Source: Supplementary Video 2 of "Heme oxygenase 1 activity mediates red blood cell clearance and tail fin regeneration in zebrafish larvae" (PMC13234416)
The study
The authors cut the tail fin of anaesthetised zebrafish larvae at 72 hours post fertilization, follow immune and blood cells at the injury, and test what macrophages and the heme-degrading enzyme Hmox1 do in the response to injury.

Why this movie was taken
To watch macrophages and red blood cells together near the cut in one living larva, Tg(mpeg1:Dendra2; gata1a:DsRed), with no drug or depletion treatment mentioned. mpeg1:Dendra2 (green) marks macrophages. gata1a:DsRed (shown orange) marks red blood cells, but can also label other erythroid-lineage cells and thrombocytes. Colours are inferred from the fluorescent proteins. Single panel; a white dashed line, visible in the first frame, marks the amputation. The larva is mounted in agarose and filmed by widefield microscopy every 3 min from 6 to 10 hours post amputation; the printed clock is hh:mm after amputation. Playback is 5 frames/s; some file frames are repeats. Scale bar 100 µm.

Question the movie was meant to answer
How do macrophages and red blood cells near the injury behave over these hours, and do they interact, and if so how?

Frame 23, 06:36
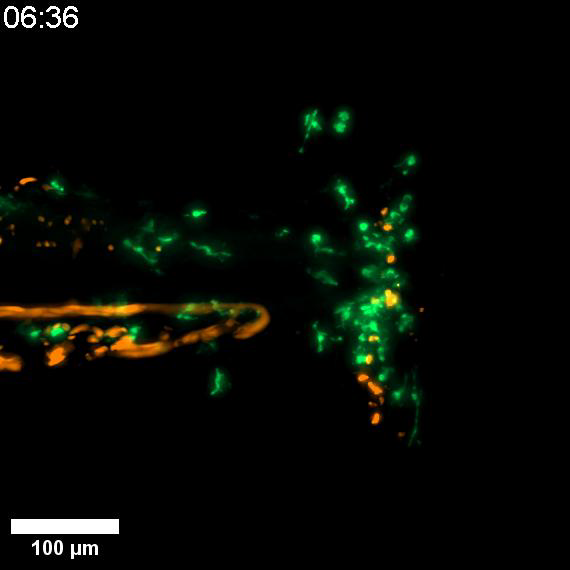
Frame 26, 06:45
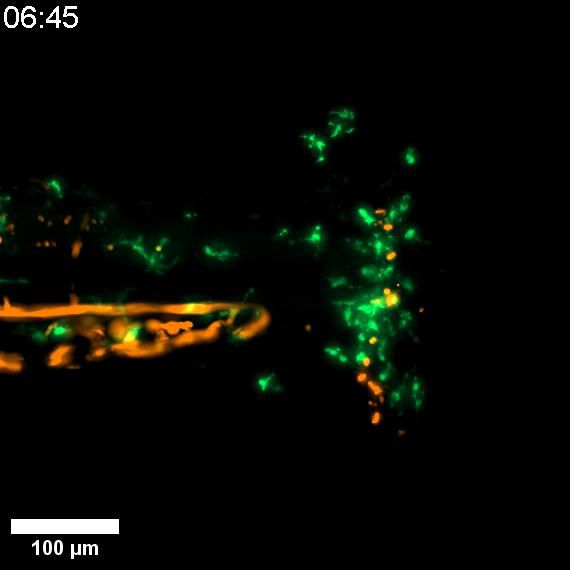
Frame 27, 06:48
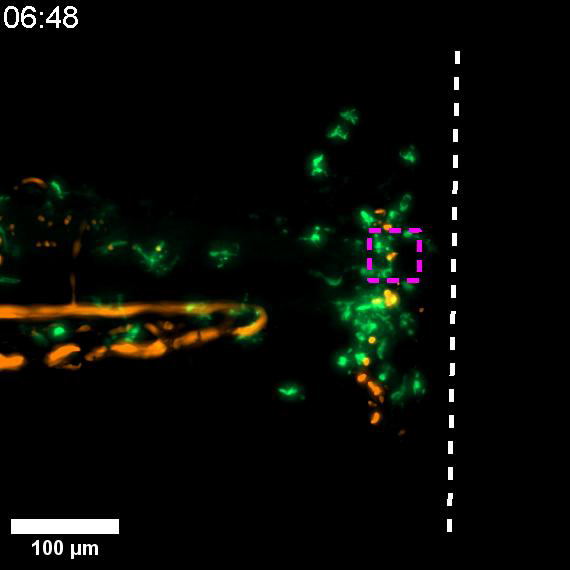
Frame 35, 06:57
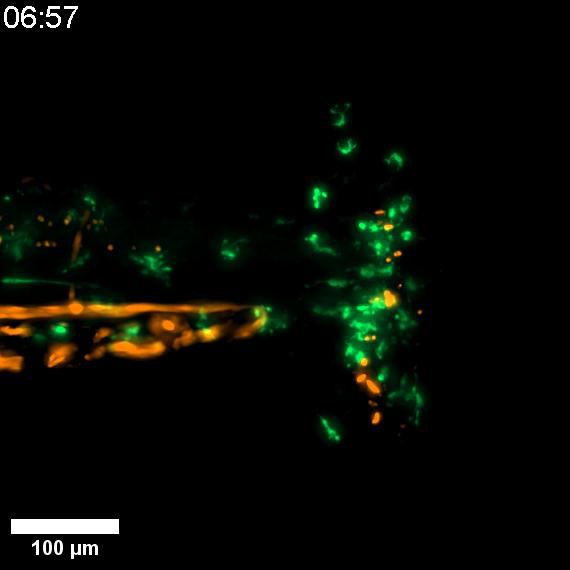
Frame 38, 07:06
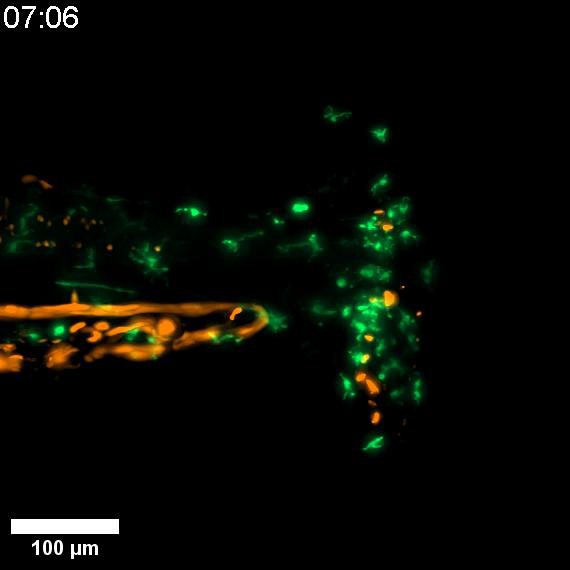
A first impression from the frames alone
A stray red cell is touched, becomes angular, splits and is gone within about 15 min. Frames: at 06:48 the smooth body turns angular in place with Dendra2 on its edge. It is two-lobed by 06:54, two pieces about 10 µm apart by 06:57, one by 07:00 and gone by 07:03, while neighbouring bodies persist. Inference: a macrophage may take a damaged red cell apart by bites rather than swallowing it whole. No DsRed appears in a neighbour afterwards, so the label would have to be quenched or degraded within minutes, or the red cell fragments and lyses under traction. Two touching cells separating and leaving focus is the main alternative.

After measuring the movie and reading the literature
Stray blood cell splits and vanishes near macrophages
In a cut zebrafish tail one stray red-labelled blood cell splits in two and vanishes within about six minutes; the authors show this same event in their Figure 5C, and the movie does not show whether the nearby macrophages caused it.

What cannot be tested comes first: with one widefield plane every 3 min and no macrophage-depleted movie, the cause of this event cannot be established.

Red cells that stray into a wound must be cleared, and macrophages are the expected cleaners. The first reader saw one stray DsRed body split and vanish, and proposed that a macrophage bites it apart.

The event is real, once. Of 8 wound bodies followed from 06:00, this one splits and then vanishes, one more vanishes without visible splitting, and 6 last to 10:00. Here there are two pieces about 10 µm apart at 06:57, one remnant at 07:00 and none at 07:03; summed red goes 12.7k, 11.3k, 4.2k, 0.3k while a reference body stays within about 4%.

Two details fail. The body was already two-lobed at 06:24-06:27 and then compact again. Green on its rim was as high at 06:24 as at 06:48, and low at most points of the split. 'Touched, deformed, split' is picked out of half an hour of shape change and passing overlap.

Size favours a single cell that fragmented and then lost its label by lysis, about 55%. Several measurements go against this. At least two other bodies split and persist, so parting of clumped cells is common here. In the sharper Fig 5C the 07:00 remnant is a hollow ring with a faint smear, as a leaking or a defocused cell would look. Two cells parting and leaving focus keeps about 20%.

The bite reading gets about 10%. Green reaches 27% of the rim at only 1 of this cell's 21 time points, while all 4 bodies with much more green survive, although some of those may already be inside macrophages. A ventral body separates at 09:33, and the Region 1 cell disappears, without such overlap. In favour, Fig 5C has a faint orange speck on green at 07:03, below what the compressed movie can show.

The paper already has it. Fig 5C is this cell at these times; the text says fragmentation, localized hemolysis and macrophage help without phagocytosis. Depletion raises red-cell counts at 24 h (Fig 6E, Fig S7), which supports macrophages in the population and says nothing of splitting. Supplementary Video 1 has no red-cell label. What is added is a caution about one panel. Low interest.

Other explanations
1. Two touching cells (or red cell plus thrombocyte) part, then leave focus: about 20%. For: two-lobed 30 min earlier; ring-shaped, broader remnant at 07:00; clumps in this movie do come apart and persist: dorsal body sheds a lasting piece at 06:24, ventral body separates at 09:33 into a round cell and a thin dim string. Against: combined size of one compact body; both pieces vanish within 6 min leaving no visible blur.
2. Macrophage-assisted lysis or traction without uptake (paper's suggestion): about 12%, counted apart from cause-unknown lysis. For: contact at 06:48; more gata1a+ cells at 24 hpa after depletion (Fig 6E, 13 larvae per group) and more o-dianisidine dots (Fig S7). Against: those are counts, silent on splitting; ventral body split and Region 1 loss happened with contact below threshold level in all their frames before the event.
3. Macrophage bites: about 10%. For: contact, and the faint speck on green at 07:03. Against: contact reaches 27% of rim in only 1 of this cell's 21 time points, whereas 4 of 4 bodies with much more green (39, 81, 79 and 41 of 81 time points) survive to 10:00; no detectable transfer in the movie, though that test is weak: the authors' Region 1 debris reaches only 31-35.
4. Bleaching, drift, bad frame: excluded by the reference body.
Remaining about 3%: other.

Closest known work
PMC13234416 (source, opened) is nearest: same cell, same frames, same split and loss, and non-phagocytic macrophage help proposed. What is left: only the word 'bites', plus the caution that shape change and contact predate the loss.
PMC12716991 (opened, passages): macrophage trogocytosis of cultured cells, bites about 1 µm visible inside the macrophage; here pieces of about 5-7 µm, no clear uptake.
PMC2009535 (opened, passages): monocytes lyse antibody-coated human red cells after close contact; those authors attribute it to contact and subsequent phagocytosis, so it is not a precedent for lysis without uptake (corrects my first version).
PMC12771552 (opened, passages): uptake of injected human red cells in adult zebrafish brain; no splitting.
PMC6171960 (not opened, abstract): heme-iron recycling by kidney macrophages in zebrafish.

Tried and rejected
Global focus loss or bleaching. Repeated frames as a source of apparent stasis. DsRed gain in neighbours (none detectable in the movie; weak test, and the sharper figure shows a faint speck). Diffuse red cloud (none). Contact as predictor of loss: 4 of 4 bodies with the most green survive, 2 of 4 with less green vanish; too few for statistics, the reverse of what bites predict, but survival inside green could also be bodies already engulfed or at another depth, and overlap in widefield is not contact. Splitting as a sign of imminent loss: at least 2 bodies split and persist. 'Bright301', 'clump378' and early 'dorsal224' are clumps, so N=8 counts bodies, not cells. Whether the 07:00 remnant is the larger or smaller piece is unsettled (nearer the larger, 4 against 9 px). Region 1's cell was large and blurred (out of focus), so its loss could also be a departure from view; the authors read it as loss with debris.

